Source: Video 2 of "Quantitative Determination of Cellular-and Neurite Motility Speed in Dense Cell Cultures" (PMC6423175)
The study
The authors develop software to segment cell bodies, neurites and membranes in time-lapse images, and to measure how fast they move in cultures too dense for tracking single cells.

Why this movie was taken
It is an example recording of a primary hippocampal culture from newborn Wistar rats, a mix of neurons and glial cells, about two days old at the start. No drug treatment is mentioned for it. It is a single field filmed by phase contrast with a 10x objective in a temperature-controlled chamber. No fluorescent marker is used; the grey-scale frames appear digitally processed, with cells and processes bright on a darker background, but the exact processing is not stated. Images were taken every 15 min for about 48 h (192 frames). The printed clock appears to restart after 24 h, so the last frame, marked 23:45:00, is probably 47 h 45 min. Focus was adjusted by hand every 8-12 h. No scale bar is given.

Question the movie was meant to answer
How do the cell bodies and their processes behave over the recording, and does anything about their arrangement or movement change?

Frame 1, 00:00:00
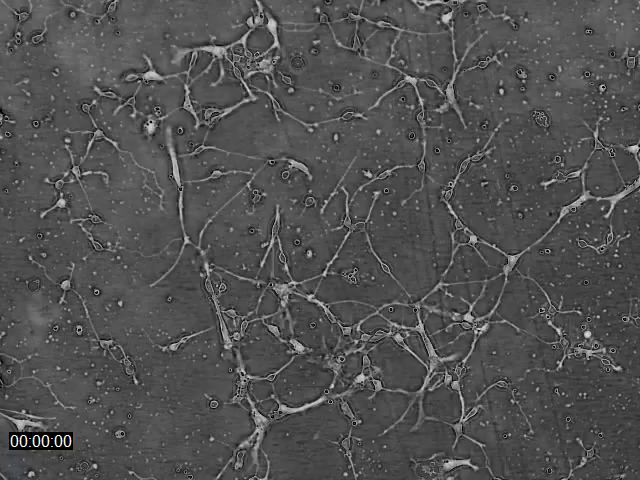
Hippocampal cells taken from newborn rats are rebuilding a network after being dissociated and plated about two days ago. Such cultures mix postmitotic neurons with dividing glia. In other hippocampal cultures, neurons of this age are usually growing an axon and shorter future dendrites: growth cones pull on adhesions while microtubules and membrane are added behind them. Glia spread, migrate and supply trophic support and a surface to grow on. With no drug mentioned, the recording probes spontaneous behaviour: how fast somata and neurites move, and whether that changes as contacts accumulate.

At the start, the network is already connected but patchy. Small spindle-shaped or multipolar somata, probably mostly neurons, extend thin processes, and many sit strung along shared strands like beads. In the lower centre, these strands meet at clumps of cells and enclose open, polygonal spaces; their straight runs suggest tension between anchored nodes, though one frame cannot prove it. Elsewhere, isolated cells bear neurites with free ends, so there is still bare substrate to explore. The thicker, broader processes may be glia or bundled neurites, which phase contrast without markers cannot separate. Scattered small round bodies are probably dead cells and fragments left by dissociation.

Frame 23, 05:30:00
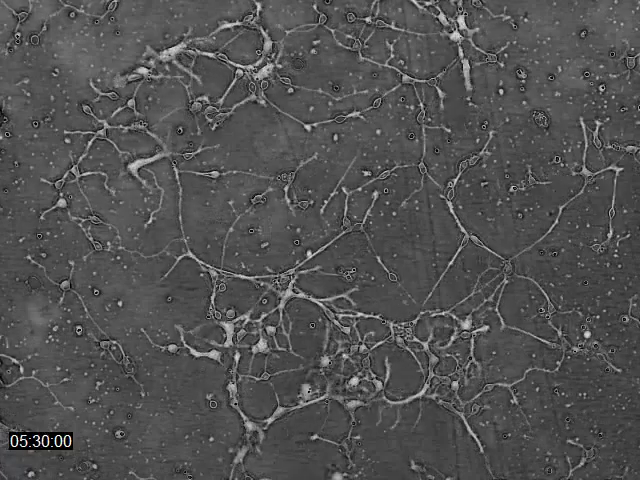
Two kinds of motility are separating, and one mobile cell has probably divided. The broad, thick-processed cells shift within hours, while most small neuron-like somata barely move. At upper left, a long spindle cell shortens and branches on its strand during the first two hours, then swings off toward the left by about 03:45, leaving a thin neurite where its body lay. At right, the thick cells on the strand from the main node also depart, and the strand thins.

In the upper-right network, a thick cell on a strand rounds into a smooth disc by 04:15 (rounded cells look dark in this processed contrast). Two bodies lie there by 05:00, and by 05:30 one sits at the node with the other as a spindle below it. Rounding followed by cytokinesis fits. Since glia in postnatal hippocampal cultures proliferate and neurons do not (PMC8906639), some of the thick cells are therefore probably glia or their progenitors, not bundled neurites.

The network is remodelled as they move. In the lower centre, strands shift, merge and re-branch into curved loops, while a junction to their upper right is drawn out into a straight, taut strand. Migrating cells pulling on neurites, plus zippering, could do this, though neither force is visible. Isolated neurons at lower left hold their positions.

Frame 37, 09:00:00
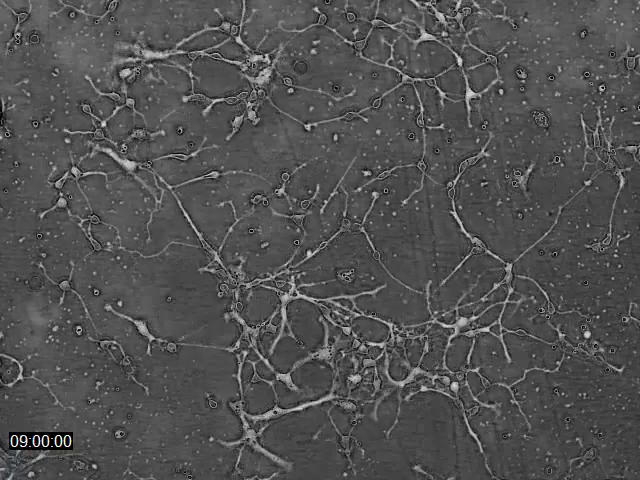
Migrating glia-like cells are still reshaping the network, and one of them roams between the others. At the left edge of the dense plexus, a thick cell pulls off the rim and thins into a spindle between about 06:45 and 07:30. A separate grainy, vacuole-filled cell comes out beside the rim by about 07:15, lies against the spindle from 07:30 to 08:00, then moves on and reaches the strand junction by 08:45. The two meet and part, so this is contact between neighbours and not a division. Its grainy look and quick, amoeboid shape changes suggest microglia. The spindle ends up on open substrate, so these cells do not need neurites as tracks.

The long strand from the upper-left group loses its bend, mostly by 07:45, and runs straight into the plexus. To the right, the earlier taut strand loses its lower reach while its upper node shifts away, as expected if an attachment under tension let go. Inside the plexus, a thick cell advances into an open space, subdividing it. Most small somata hold position, though one slides along its neurite toward a neighbouring node.

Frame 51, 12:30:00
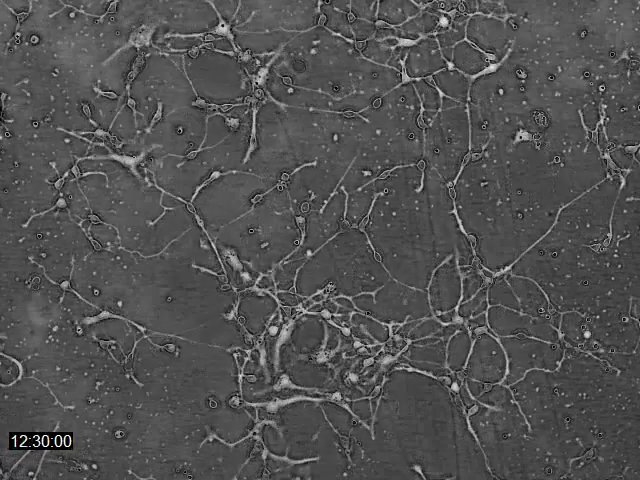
Fast-moving non-neuronal cells keep wandering over the slower neuronal scaffold. A grainy, vacuole-filled cell, probably the one last noted at the strand junction, moves up the strand by 09:30, crosses onto open substrate by 10:45, and is back at the plexus by 12:00, stretching out there by 12:30. This amoeboid round trip suggests microglia clearing debris, although no engulfment is visible. The spindle cell at lower left keeps going outward, away from the plexus and toward a lone neuron, leaving a thin process behind.

The network gains links as well as losing them. At upper right, a thick cell shifts sideways while a process reaches the middle strand, making a straight bridge that joins two neuronal groups. Within the plexus, thick cells elongate side by side, and neurites to the right open into rounded loops, probably as adhesions and tension redistribute. Most small somata still move little.

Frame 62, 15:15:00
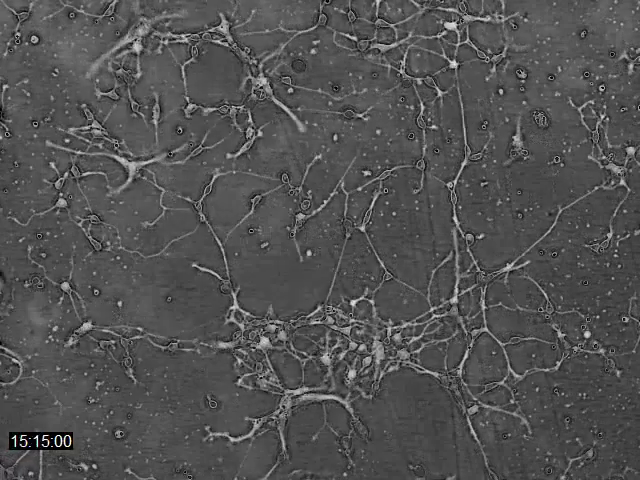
The plexus is pulling itself into a more compact network. Its upper fringe loses its link to the neuron pair above by about 13:30 and retracts into a dense border by 14:00. A neurite from the neighbouring group stays attached, and its lower end shifts along that border until the strand runs straight and steep. It follows its moving anchor without slackening, which supports tension, probably actomyosin contractility with neurite zippering.

The grainy cell elongates at 13:00, then enters the plexus. A similar cell crosses an inner space at about 14:15, so migrating cells may loosen contacts there, although tension alone could explain the retraction. On the plexus's right side, a thick cell rounds into a smooth disc at 13:15 and two bodies lie there by 13:30, one lengthening into a column by 14:00; division of a glia-like cell fits this best.

Small somata are less static than before: one slides down its neurite and by 14:00 sits as a triangle at the branch point, a balance of pulls. In the upper network, a thick process swings sideways from about 13:30 to 14:45, so remodelling also reaches outside the plexus.

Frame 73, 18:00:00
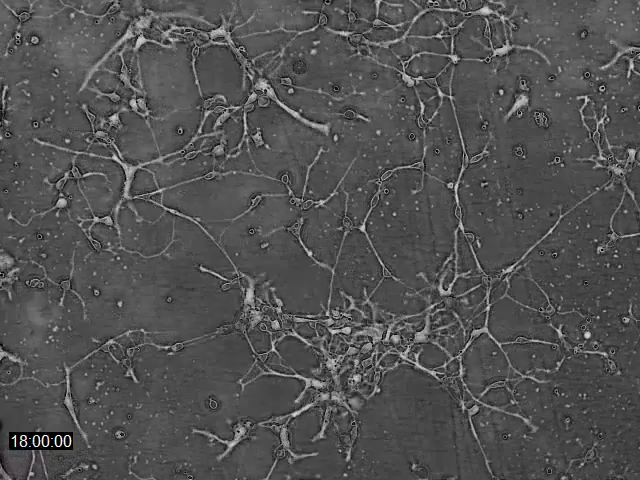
The plexus keeps consolidating, now mainly along its lower side, where cells are probably also dividing. The thick, arched process there shortens from about 15:45. By 16:45 its body and a grainy cell beside it have rounded into smooth discs, opening a gap at 17:00; by 17:15 about four bright, broad bodies occupy the site, and by 18:00 they have spread into a branched node. Two cells rounding and each splitting would fit, but crowding hides which bodies are sisters, so glia-like cells detaching and re-adhering remain possible. Compaction is not one-way: short processes again project from the upper border.

Above the plexus, a small neuron-like cell shows targeted outgrowth. Its process lengthens and turns sideways by 17:30, then meets the thin vertical strand by 18:00. The strand bends at the meeting point, suggesting adhesion and pull; phase contrast cannot show a synapse.

At lower left, the broad cell swings off the strand's end and elongates onto open substrate, trailing a thin process. The long upper-left strand is re-routed to the star-shaped cell, as somata on it shift.

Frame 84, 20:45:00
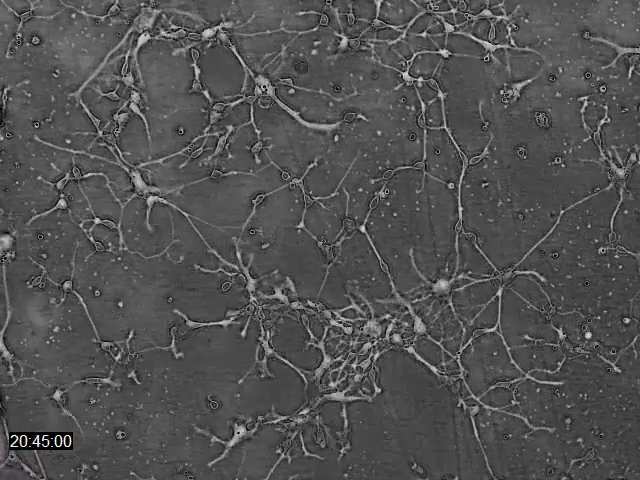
Motile, glia-like cells break one route out of the plexus while neurons tighten others. A grainy, vacuole-filled cell, like the probable microglia noted earlier, leaves the plexus's left edge with a thick companion by 18:30. It spreads beside the strand at 19:00, lies on the route by 19:30, and from about 20:00 is a smooth, rounded body there. By 20:15 the link to the lower-left neurons has gone and a thick cell projects from the plexus instead. Disturbed adhesions or traction could explain the break; severing or engulfment is not visible.

The small neuron that contacted the vertical strand now moves its soma toward that contact, mostly after 20:15, leaving a process-bearing node behind. This resembles somal translocation, in which motors pull the nucleus along an anchored process. Nearby, the triangular soma becomes a spindle as its neurite straightens into the plexus, supporting the balance-of-pulls idea.

In the upper network, a thick process extends and curves to a formerly isolated neuron by about 19:30, and the contact persists. A cell at the plexus's upper right compacts into a bright, rounded body; rounding for division is possible but unproven.

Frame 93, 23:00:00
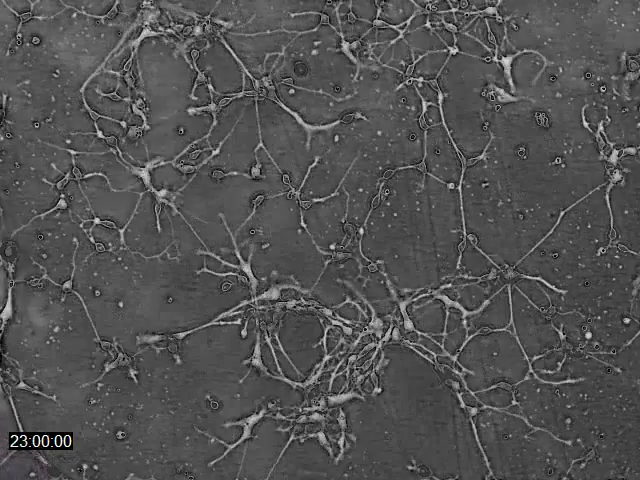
Glia-like cells are dividing around a plexus that is loosening and re-attaching rather than simply compacting. The rounded cell at its upper right gives up its processes, is a smooth disc at 21:15, and appears as two bodies by 21:30. They move apart, one along the strand away from the plexus, the other becoming multipolar by 22:00. The star-shaped cell thins, rounds at 22:30 and then leaves two bodies, separated by 23:00, and a cell in the right-hand network goes from disc to two bodies between 21:45 and 22:15. Mitotic rounding and cytokinesis fit this repeated sequence, although no chromosomes are seen. It supports a glial or progenitor identity for the thick, branched cells, since neurons do not divide.

The cell projecting from the left edge lengthens with its bundle by 22:00 and ends close to the lower-left neurons, nearly closing the broken route, though contact is uncertain. The spindle-shaped neuron's straight neurite shortens and bows from 21:30, so it has probably lost tension as an anchor shifted or let go below. Around the plexus's left space, by contrast, straight strands fan out between rim and base, as unzipping neurites or cells under tension would.

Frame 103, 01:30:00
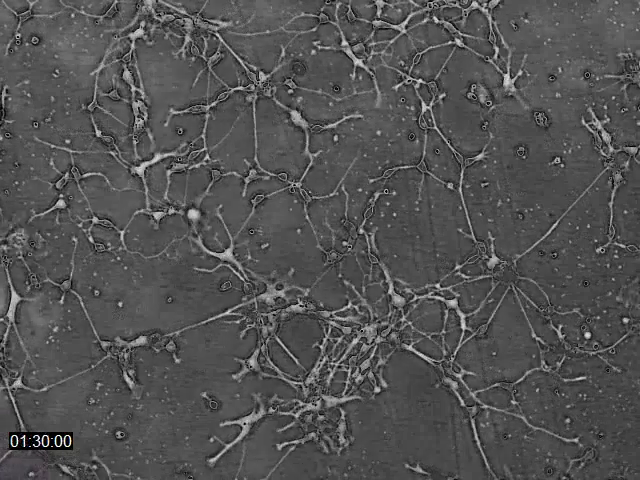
The scattered neuronal groups are joining into a wider network, with motile glia-like cells helping to form the links. At lower left, the projecting thick cell moves in among the neurons and leaves a thin, straight strand to the plexus, so the broken route is now probably restored; a new thin process also reaches the left-edge cells by about 00:15.

In the upper network, the vacuole-filled cell at the node rounds into a smooth disc by 23:30, and two bodies stand there by 23:45, so another division is likely. One stays at the node; the other advances along the curved process, and its downward branch reaches the neuronal node below by 01:30. A newborn glia-like cell can thus form a link within about two hours. The neighbouring strand's branch point slides down to a formerly separate neuron pair, consistent with zippering.

The two probable sisters from the star-shaped cell move apart. The mobile one carries a broad front at 00:45, then becomes a bright ball by 01:30, touching a process from the branched plexus cell. So soon after division, loss of adhesion fits this better than a second mitosis.

The clock has restarted, so this is about 25.5 hours.

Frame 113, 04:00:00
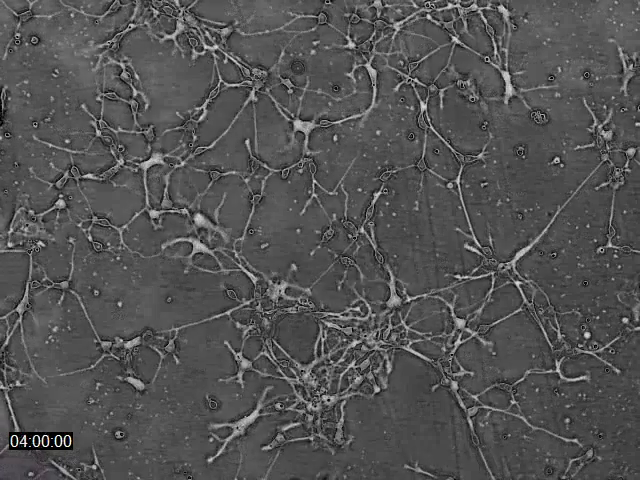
Motile glia-like cells are still exchanging contacts, joining some neuronal groups while links elsewhere fail. The bright ball puts out short processes by 02:00 and re-spreads as one elongated cell by 02:45. No daughter pair appears, so temporary loss of adhesion now fits better than mitosis. Its branched neighbour shifts away from the plexus, yet the neurite that ended on it keeps a connection by joining the remaining strand, probably by adhering to it.

In the upper network, my "reached" contact was temporary: the thick cell's downward branch is free by 02:00 and reconnects by about 03:15. Its side process meets a descending thick process, making a continuous arc between two groups.

A grainy cell swells at a neuronal node around 02:00-02:15, and the neurite to the node above is gone by 03:15. Traction or microglial disturbance could explain this; cutting is not visible. The new lower-left link to the left-edge cells is also lost. At right, a thick cell moves onto the long straight strand, again using it as a track.

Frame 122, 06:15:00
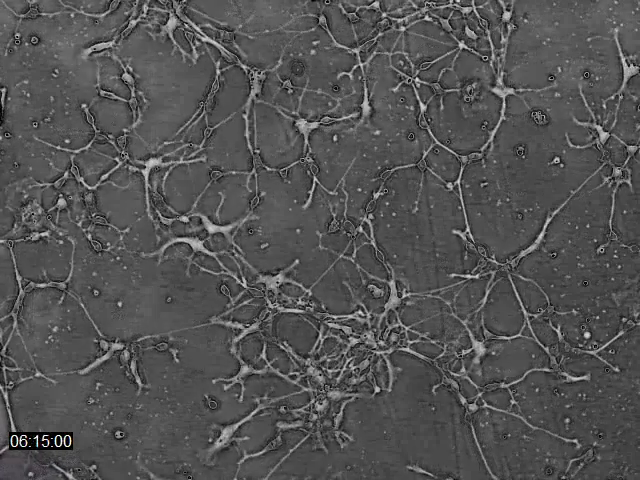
Motile glia-like cells keep changing which cells the neurites are anchored to, so links are exchanged while the wider network persists. The thick cell on the long right-hand strand elongates and travels away from the junction, reaching mid-strand by 05:30; this strengthens the idea that it uses the strand as a track.

At upper right, a thick cell's descending process reaches the neuronal node below by about 05:00 and persists as a broad arc, closing a loop. In the neighbouring arc, the thick soma slides down its own process toward its partner, resembling somal translocation.

Above the plexus, the re-spread cell, possibly the former bright ball, broadens and branches. By 06:00 a neurite that had run to the plexus ends on this cell instead, its attachment probably carried sideways by adhesion and traction. The lower-left link thins as its thick base branches, but a fine strand survives. Right of the plexus, a shifting cell bridges to the next strand.

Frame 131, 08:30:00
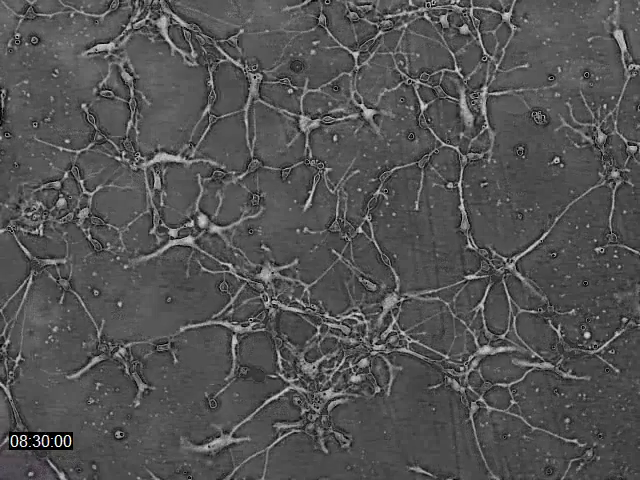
Glia-like cells rework the plexus's left edge, strengthening one outward route while a neighbour rounds up, probably for division. A thick process advances along the fine link to the lower-left neurons from about 07:00, and by 08:30 it covers roughly half the strand. Below it, the branched cell draws in its side processes from about 08:00, is compact by 08:15, and at 08:30 is a smooth, two-lobed body at the same site, still tied by thin processes on both sides. Mitotic rounding, with the cell beginning to split, fits this quick change in place; loss of adhesion alone is possible. Another thick cell spreads farther out below, trailing a straight strand.

The cell on the long right-hand strand reverses, nearing the junction by 07:00, so its track use is not one-directional. In the upper-right loop, the node thins as a broad cell appears inside by about 07:30, where a grainy body had been; debris uptake is possible but unproven. The star-shaped cell stretches sideways to a neighbouring node. At the left edge, the neurite loop opens and straight strands fan from a shifted node, consistent with redistributed tension.

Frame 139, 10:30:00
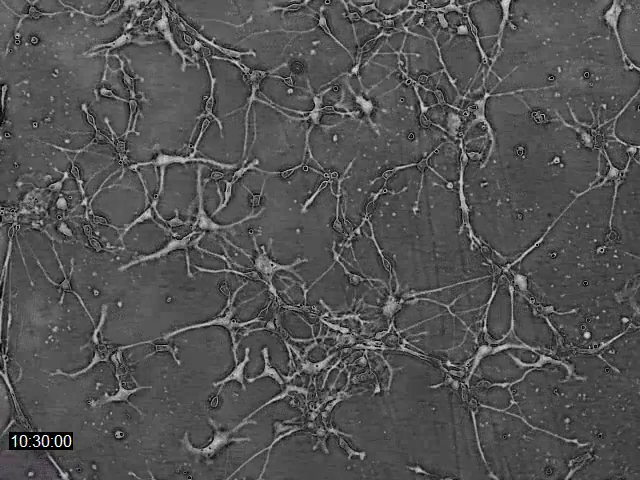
Glia-like cells are re-spreading along the plexus's left edge, and one has almost certainly divided. The cell that rounded there by 08:30 is two joined, thick cells by 08:45; the bridge between them parts by about 09:15, leaving two similar cells with a gap. Rounding, a two-lobed stage, a thinning bridge and then separation at one site follow the course of mitosis and cytokinesis, although no chromosomes are seen. By 10:30 both probable sisters extend new arms, so they return to exploring within two hours.

Migration continues elsewhere. The cell below curls a broad front into a hook, the lower-left one re-spreads as a multipolar cell, and a soma, probably the strand traveller, emerges past the right-hand junction by about 09:30.

At the left edge, the fan's node is drawn up into the clumped neurons and its strands still run straight, consistent with an anchor moved under tension. The thick lower-left link persists.

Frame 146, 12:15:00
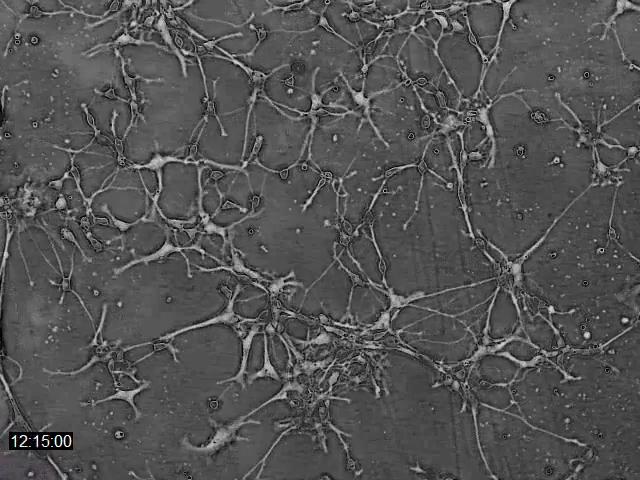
Glia-like cells are dividing and re-spreading around the plexus, and its left side is re-anchored. The two probable sister cells each lengthen an arm toward the plexus, reaching its rim by about 11:30 and then standing as parallel, taut columns. Their matched behaviour fits sisters, but nearby cells drawn to the same adhesive rim could do the same.

Above them, the branched cell draws in its side processes and elongates by 11:00, and is dark and compact by 11:15. From 11:45 a spindle-like body lies along the strand and a second body with fresh short arms sits at the node. The cell at the plexus's upper-right node likewise loses its radiating processes and is a dark disc with a bright centre at 11:30. By 11:45 two bodies lie there, one at the node and one stretched toward the plexus, with a clear gap by 12:00. Both sequences fit division, the second more clearly because less is hidden by overlap; no chromosomes are seen.

In the upper network, a spindle cell retracts from the strand and becomes triangular, while the star-shaped cell extends longer arms. The right-hand traveller moves back into its junction.

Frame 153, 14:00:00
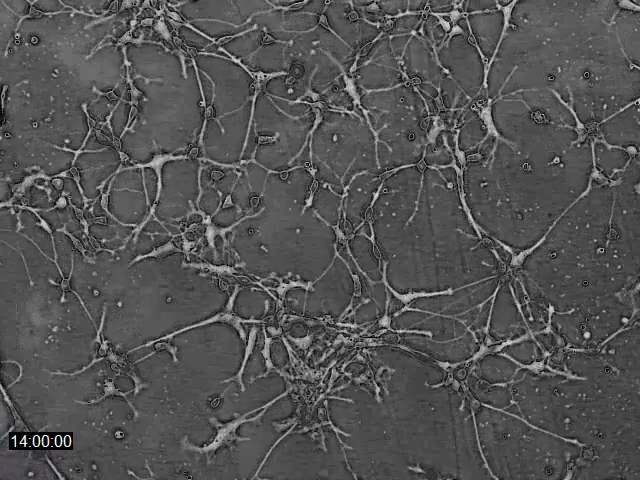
Glia-like cells are re-spreading at the left edge while giving up part of the plexus's outward route. The grainy left-edge clump opens into branched, thick processes from 13:00, and by 13:30 a thick process lies along the upper part of the fan, so migrating cells are probably using neurites as tracks there too. The fan's strands shift with this, yet the small neuron where they converge holds its position.

Nearer the plexus, the branched cell's link breaks by about 13:30. Its body shortens toward the neighbouring node, while a thick, free-ended cell is left on the plexus side. That fits failed adhesion followed by actomyosin retraction, although a migrating cell may have disturbed the contact.

Elsewhere, the star-shaped cell becomes a long spindle by 13:30, and a thick arm from the plexus's upper right advances along the strand toward the right-hand junction. The probable sister cells now behave differently, one slanting away while the other shortens, so their paths are set more by local contacts than by shared origin.

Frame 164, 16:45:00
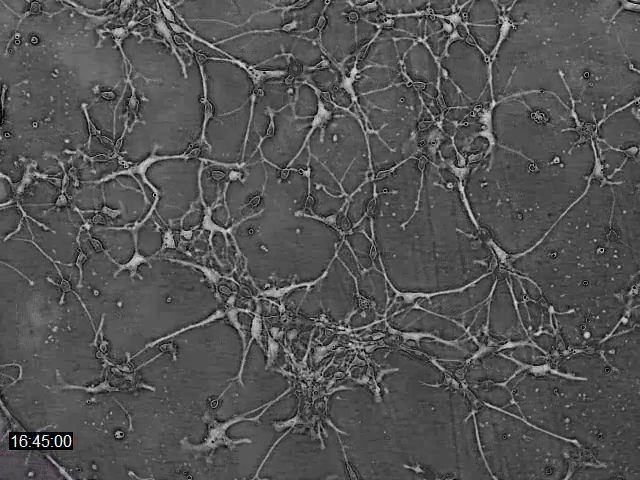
Motile, glia-like cells are extending the plexus along existing neurites, and another has probably divided above the left rim. There, the cell that had shortened rounds into a smooth, compact body at 14:15, and two bodies lie in its place by 14:30. By 15:00 they face each other across an open ring, and by 16:45 the outer one is branched and anchored between a curved neurite and a thin strand to the plexus. Its retraction at the end of the last interval may thus have been the start of mitotic rounding rather than failed adhesion alone.

The thick arm at the plexus's upper right completes its run to the right-hand junction by about 15:30, and the other arm on the upper rim later lengthens onto the strand toward the middle neurons. Both follow strands already in place, supporting neurites as tracks for adhesion and protrusion.

Nearby, a small angular cell changes shape almost in place until 15:45, then climbs to the neurite above, so it is probably a migratory non-neuronal cell. The star-shaped cell's descending process joins the middle group by about 15:00, then its body becomes compact again. The thick lower-left link persists, while its base draws in against the rim.

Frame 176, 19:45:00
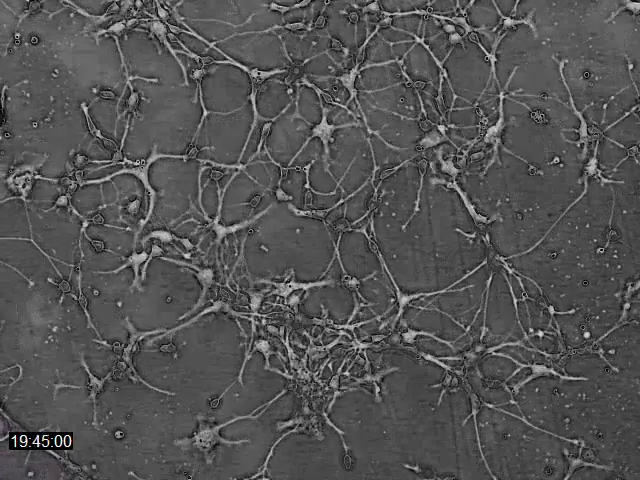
Motile, glia-like cells are giving up some recently occupied strands and gathering on others, while the neurite network beneath them persists. The thick arm at the plexus's upper right shortens to a triangular cell at the branch point by about 18:15, leaving only thin strands to the right-hand junction, so its run reported earlier was temporary. The thick cell above that junction also draws back up its strand. Release of distal adhesions and actomyosin retraction would explain the pattern.

Above the left rim, small compact cells cluster by 17:45, then elongate end to end toward the branched cell by 19:15, probably crawling on each other and on neurites. The small angular cell apparently moves down past a neuron and on to the middle group by 19:45; this roaming fits microglia or a glial precursor.

The left-edge cells draw together into a vacuole-filled body by 18:15, which could be microglia or stressed cells. At lower left, one cell separates outward as its neighbour's process joins the thick link, reinforcing it.

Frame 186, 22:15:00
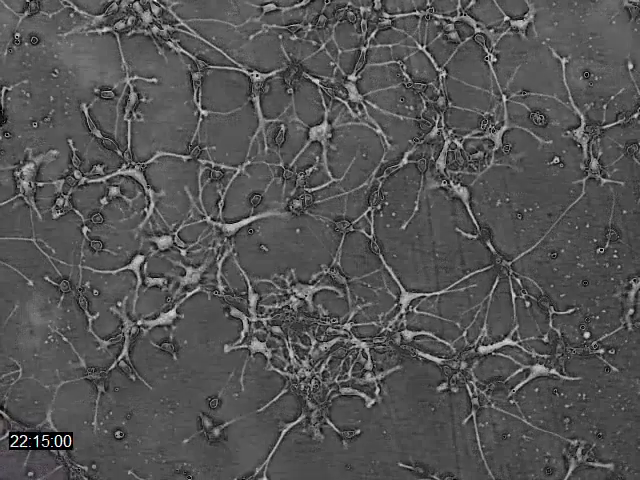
Glia-like cells are redistributing along the plexus's left side, and one below it has probably just divided. The isolated vacuole-filled cell below the plexus stays spread until 21:30, draws in its arms by 21:45, and at 22:00 is a compact body with a single bright centre on a thin process. At 22:15 two bright bodies lie side by side there. Rounding followed by cytokinesis fits this, and on open substrate a hidden neighbour is unlikely; sudden adhesion loss or early death would not readily give two bodies.

The thick outward link is losing its bulk near the rim. Its paired processes merge into one column by 21:00, which swells in mid-course at 21:45; by 22:15 a broad body lies near the lower-left node and only a tapered end points to the plexus. The link's thickness was therefore largely a migrating cell, so the reinforcement I reported was temporary. Above it, the compact rim cell re-spreads into a branched form by 21:00, giving up its curved connection, while fine strands beside it gather into fewer, straighter ones, as zippering and tension would produce.

At the left edge, the vacuole-filled body elongates again after 21:45, favouring a motile cell over a dying one.

